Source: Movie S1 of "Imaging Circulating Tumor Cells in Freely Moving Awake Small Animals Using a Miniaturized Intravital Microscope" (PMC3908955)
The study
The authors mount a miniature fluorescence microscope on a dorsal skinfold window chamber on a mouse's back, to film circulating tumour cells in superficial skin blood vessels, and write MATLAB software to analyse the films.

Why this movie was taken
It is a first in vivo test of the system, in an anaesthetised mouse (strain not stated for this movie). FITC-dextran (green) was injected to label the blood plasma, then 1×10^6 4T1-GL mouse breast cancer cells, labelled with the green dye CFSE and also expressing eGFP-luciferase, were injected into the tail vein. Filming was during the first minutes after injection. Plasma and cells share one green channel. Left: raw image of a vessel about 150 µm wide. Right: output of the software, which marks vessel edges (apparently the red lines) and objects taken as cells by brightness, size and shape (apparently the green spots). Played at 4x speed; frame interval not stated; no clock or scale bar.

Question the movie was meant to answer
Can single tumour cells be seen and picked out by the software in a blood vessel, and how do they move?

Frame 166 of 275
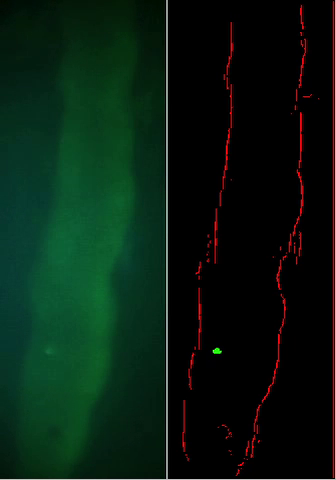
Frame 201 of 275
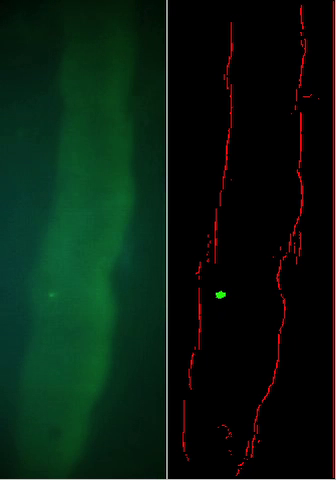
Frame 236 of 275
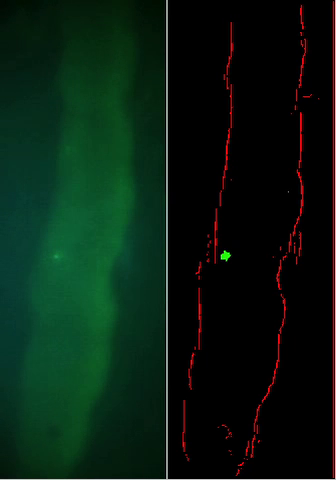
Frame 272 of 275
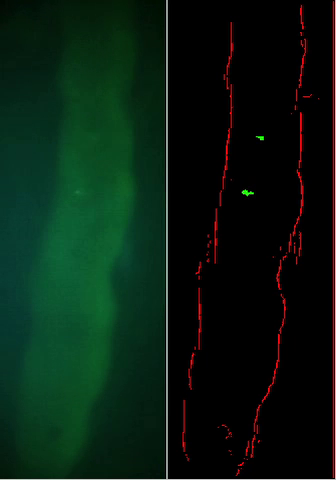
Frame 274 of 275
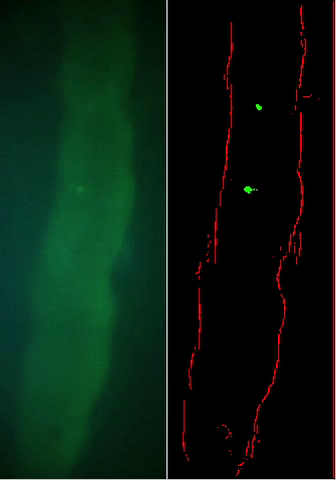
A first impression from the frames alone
Two neighbouring cells in one vessel travel at very different speeds, up to about tenfold apart. Seen: the cells are level near frame 266. By 274 the central cell is far downstream, while the slow cell has moved less than about one cell diameter. Both are in the same frames, so repeated or missing frames cannot create the difference. At 236 the slow cell was nearer the side wall, so distance from that wall does not explain its slowness. Known: speed falls toward a vessel wall, and adhesive contacts can hold cells well below the local plasma speed. Inference: the slow cell is travelling close to the wall facing the microscope, or is held intermittently by endothelium. Slow rolling by a tumour cell minutes after injection would matter, but the projection hides depth.

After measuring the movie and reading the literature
Fast tumour cell overtakes slow one in vessel
In one mouse blood vessel a single tumour cell overtakes a neighbour about eight times slower, a difference the paper already plots; the slow cell probably lies close to the vessel wall, but whether it also sticks to the wall cannot be told from this film.

Not testable here: depth, adhesion and true plasma speed. What is seen is one overtaking event, in one vessel of one mouse. A bright cell that has crept along for nearly 200 frames is drawn level with at frame 266 by a fainter one, which then leaves it behind. Raw-image fits give 9.99 against 1.31 px/frame over frames 257-274, a ratio of 7.7: 5.7 before they meet, 10.8 after. Both cells share the frames, so repeated frames and time jumps cannot create it. The observation is confirmed.

Why one is slow is inferred. The projected positions (about 0.2-0.33 and 0.38-0.48 of the width) would give only about a 1.2-fold difference in a round parabolic profile, so the hidden depth probably matters. A parabolic profile puts the slow cell's centre 5-6.5 µm from a wall, where a free sphere should move at about 0.7-1.2 px/frame (assumed radius and factors). So adhesion is not required.

I compared the cell with the moving blood texture in its own strip. In 7 of 9 windows the cell went at 0.55-1.11 of the texture speed. But in the overtaking frames it lagged: 0.59 in 254-266 and 0.42 in 266-274, the lowest of all; in one window it was faster (1.55). This speaks against my earlier wording that it simply keeps pace, and leaves room for brief adhesion, although blood slightly farther from the wall would also outrun it. Steps of cell and texture correlate (rho 0.61; 0.45 without jumps), but texture correlations are low. Sharpness is not a reliable depth cue: other slow cells are as blurred as the fast one. I put position alone at 60% and added adhesion at 30%.

The first reader's 'close to the facing wall' is thus plausible, with the facing side unproven; 'held by endothelium' is undecided.

The paper already reports the difference. Fig 3C draws both tracks and Fig 3D-E plots them as CTC3 and CTC4; the text contrasts fast central and slow edge cells and suggests possible rolling. My fast speed converts to 704 µm/s against 704.7 published (assuming 30 frames/s). The other figures add nothing on this. Rolling tumour cells in mouse veins are also reported elsewhere (PMC3974710).

One caution about the source: the speed peaks it reads as detachment fall, on its time axis, near frames 18-22, where two cells and the texture jump together, which suggests missing frames or a flow pulse. The other movie shows no vessel. Inert beads of equal size with depth-resolved flow would decide.

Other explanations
Wall proximity plus intermittent adhesion (rolling): about 30%. For: slow cell at 0.42-0.59 of local texture in three of 9 windows before or during overtaking (231-241, 254-266, 266-274); 0.59 px/frame in 231-241 and about 0.75 in 88-165 lie below or at the low end of the free-sphere estimate. Against: a near-wall cell may lag blood slightly deeper without any bonds, and no stop is seen.
Side-wall distance alone: under 5%; a round parabolic profile gives only about 1.2-fold (inference). But the reader's frame-236 argument is weak: the cell was slower there (0.59 px/frame), so side distance may contribute.
Repeated or missing frames, tracking error: under 2% for the overall ratio; they do affect speed peaks.
Fast object not a tumour cell, or in an overlapping vessel: about 5%; single colour, no depth.

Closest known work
Nearest: PMC3908955 (opened, source): same two cells, speeds plotted, possible rolling proposed. What is left: a same-frame ratio and a rough texture comparison, no new biology. PMC3974710 (opened, passages): lung cancer cells rolling in TNF-treated mouse mesenteric veins at about 350 µm/s, leukocytes about 50; same phenomenon proposed, different cell, inflamed vessel. PMC7928530 (opened, passages): simulated tumour-cell margination and detached, rolling, firm states; model only. PMC4968475 (opened, passages): free-sphere speed near a wall, the non-adhesive baseline, in channels. PMC6959371 (not opened, abstract only): model of tumour-cell rolling velocity.

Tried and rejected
Overlay artefact: rejected by raw fits. Frame repeats: both cells share them. My earlier claim that the slow cell keeps roughly the pace of the blood around it: withdrawn, a check gives 0.42-0.59 in the overtaking windows. Sharpness as a depth cue: withdrawn as strong evidence. Claim that many sudden advances follow texture jumps: narrowed to 5 of 8 large steps (4 px or more), against 34 of 148 jumps overall; small numbers, and consistent with missing frames. In a check my follower for CTC1 and CTC2 ended on the same spot, so CTC2's 3.41 px/frame is uncertain (mask: about 3.7 over frames 1-32).

